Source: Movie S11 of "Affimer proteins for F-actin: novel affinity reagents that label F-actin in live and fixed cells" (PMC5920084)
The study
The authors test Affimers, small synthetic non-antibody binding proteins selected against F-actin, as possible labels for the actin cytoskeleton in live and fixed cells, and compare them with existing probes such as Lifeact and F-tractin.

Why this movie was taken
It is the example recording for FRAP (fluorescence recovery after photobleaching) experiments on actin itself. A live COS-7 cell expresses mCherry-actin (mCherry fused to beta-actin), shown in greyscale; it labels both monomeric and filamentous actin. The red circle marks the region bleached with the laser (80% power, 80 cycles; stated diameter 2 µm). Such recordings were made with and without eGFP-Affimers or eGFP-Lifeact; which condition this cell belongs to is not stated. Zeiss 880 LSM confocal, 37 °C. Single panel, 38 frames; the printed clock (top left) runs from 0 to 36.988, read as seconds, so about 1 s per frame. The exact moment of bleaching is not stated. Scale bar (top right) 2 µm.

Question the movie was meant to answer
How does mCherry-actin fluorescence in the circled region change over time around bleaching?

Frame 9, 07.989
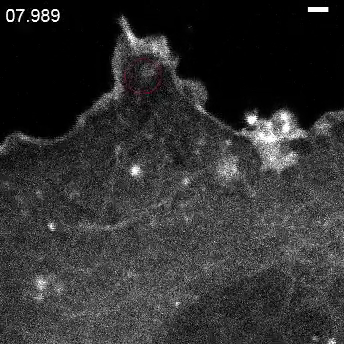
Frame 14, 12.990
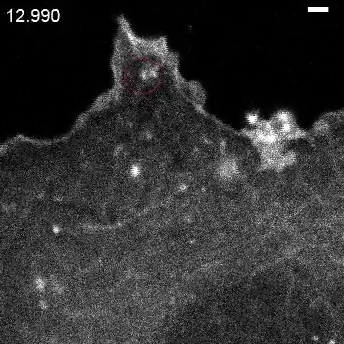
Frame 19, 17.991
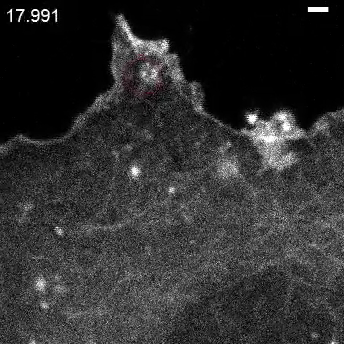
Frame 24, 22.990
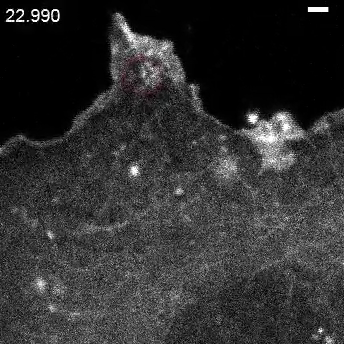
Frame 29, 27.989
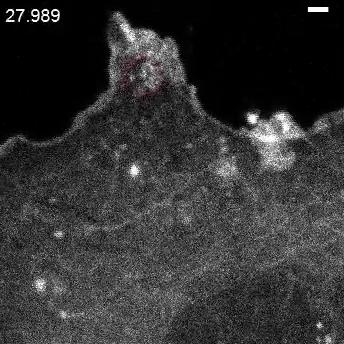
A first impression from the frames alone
Bleached actin regrows as a new focus beside the old punctum and opens around a darker centre. Seen: after an early faint haze, mCherry-actin brightens locally instead of evenly. It becomes a compact two-lobed patch by about frames 11-14, then surrounds a small dark centre from about frames 16-19, and later spreads into mottled mesh. My notes estimated about 0.6 µm between old and new foci, and an overshoot of that spot while the far half was near 60%. Established: diffusion alone smooths signal, so local excess needs capture, thicker cytoplasm or movement into focus. Inference: an assembly site survives bleaching and drives filament growth, possibly as a ruffle cup, an actin-coated vesicle or a podosome-like ring. The FRAP average would then mix exchange with net new assembly.

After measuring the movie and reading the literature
Bleached actin returns in a new pattern
In one cell, after a laser erased the red-labelled actin in a small circle, the signal came back within about ten to fifteen seconds as bright spots, one of them in a place that had been dim before, so the circle's average brightness mixes actin exchange with rearrangement.

This rests on one bleach event in one cell. The tests that would settle the cause (volume dye, membrane marker, z-stacks, Arp2/3 marker or inhibitor) cannot be run on this movie.

In a living COS-7 cell, a circle at the base of a ruffling protrusion was bleached between frames 3 and 4, and mCherry-actin came back. The first reader's description is largely right. An even haze gives way to a pattern: relative contrast in the circle rises from 0.22 to about 0.5. Two foci brighten in place with a darker gap between them.

The decisive part is the right-hand focus. It rises from 54 to 171, about 3.3 times its own earlier level, while the old punctum's position stays near half. Exchange of subunits in an unchanged structure cannot do that. Shifting the whole earlier pattern to its best fit predicts at most 110 there against 173 seen. Three things limit the claim: the left focus is explained by the old punctum's shoulder, the dark gap merely returns to its former level, and the 'ring' is beaded and not closed. The old punctum itself could also have moved about 0.9 µm. The cluster's inner edge then spreads at about 0.055 µm/s by the scale bar, though the circle measures 3.6 µm against 2 µm stated.

The interpretation is partly supported. The corrected circle average returns to only 1.0-1.1, so gain in one place is largely balanced elsewhere: rearrangement with fast turnover, not large net growth. Local assembly is inferred; a fold moving into the optical section is untested. A link to laser damage is also untested. By the same test, 0 of 4 other bleach movies show such a focus, but with different probes and regions. Against a bleach-specific effect, one unbleached site in the same cell rises 2.7-fold and stays put, and ruffles in Movie S6 show multi-fold rises, some from moving edges.

The paper's Figure 8A still shows the focus without comment, and 8B plots one average curve; Figures 7 and 9 and the supplement add nothing on it. The nearest paper opened, PMC2652108, already describes monomer refilling followed by filament signal at assembly sites. What remains is one clear example in which an ordinary-looking average hides a local threefold overshoot. A nucleating site surviving bleaching remains a guess.

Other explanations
1. A fold, ruffle or macropinocytic cup moving or tilting into the section: about 22%. For: ruffling protrusion, ring-like patch, single plane. Against: foci rise in place; no global focus change in frames 6-28. Untested, and compatible with turnover.
2. Laser injury triggers actin assembly: about 10%. For: strong dose; growth in the circle; B is the strongest stationary rise in the cell. Against: a punctum was there before; the excess is lopsided and straddles the circle edge; 0 of 4 box bleaches do it, though dose and probe differ; HeLa wound actin rises evenly and more slowly.
3. Podosome rosette or ventral actin wave: about 7%. For: beaded spreading cluster, edge speed of similar order to published waves. Against: no markers, recording too short.
4. Noise, compression, drift or display: about 1%. Dip over 8 standard errors, lobes lasting 15+ frames, published still agrees.
5. Diffusion or exchange into the unchanged pattern: excluded for B, not for A.

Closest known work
Nearest: PMC2652108 (passages opened), EGFP-actin FRAP in B16 lamellipodia: monomer refills the dark zone within 6 s, filament signal returns at the front. Same: haze first, then incorporation at assembly sites. Differs: a front band there, against an inner off-edge focus here.
PMC2851664 (passages opened): Dictyostelium actin waves, half recovery within 4 s, about 100 nm/s by treadmilling. Same: fast recovery in a moving structure. Differs: organism, established waves.
PMC3206032 (passages opened): ventral actin spots and waves in U2OS, about 1.6 µm/min, over 30% rise. Differs: TIRF, lifetime over 1 min, none bleached in the passages read.
PMC6636100 (passages opened): laser-wounded HeLa, uniform F-actin rise. Differs in damage size, speed and pattern.
PMC9639824 (abstract only): movement confounds stress-fibre FRAP; same analytical warning.
PMC5154761, PMC7614961 (openings only): macropinocytic cup rings, a rival shape.
Left as new: one example in COS-7 of a focus exceeding its pre-bleach level threefold beside an old punctum while the circle average looks like plain recovery.

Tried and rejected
A as a new focus: rejected, the old punctum's shoulder explains it. The dark centre as a new hole: weakened, it returned to its pre-bleach level. Closed ring: rejected. Steady rearward flow carrying the whole pattern: rejected, A and B are stationary and the shifted pattern under-predicts B. First control for rises elsewhere mixed moving spots with fixed ones; replaced by the stationary test in a check. In a check, windows starting at frames 5-9 have a bleached baseline inside the circle, so only the frames 1-3 baseline compares fairly there. First box-ratio test used maxima on dim pixels (S7 up to 4.9); replaced by a check. S6 rises were not sorted one by one into edges and fixed foci. The condition of this cell (with or without Affimer or Lifeact) is unknown.

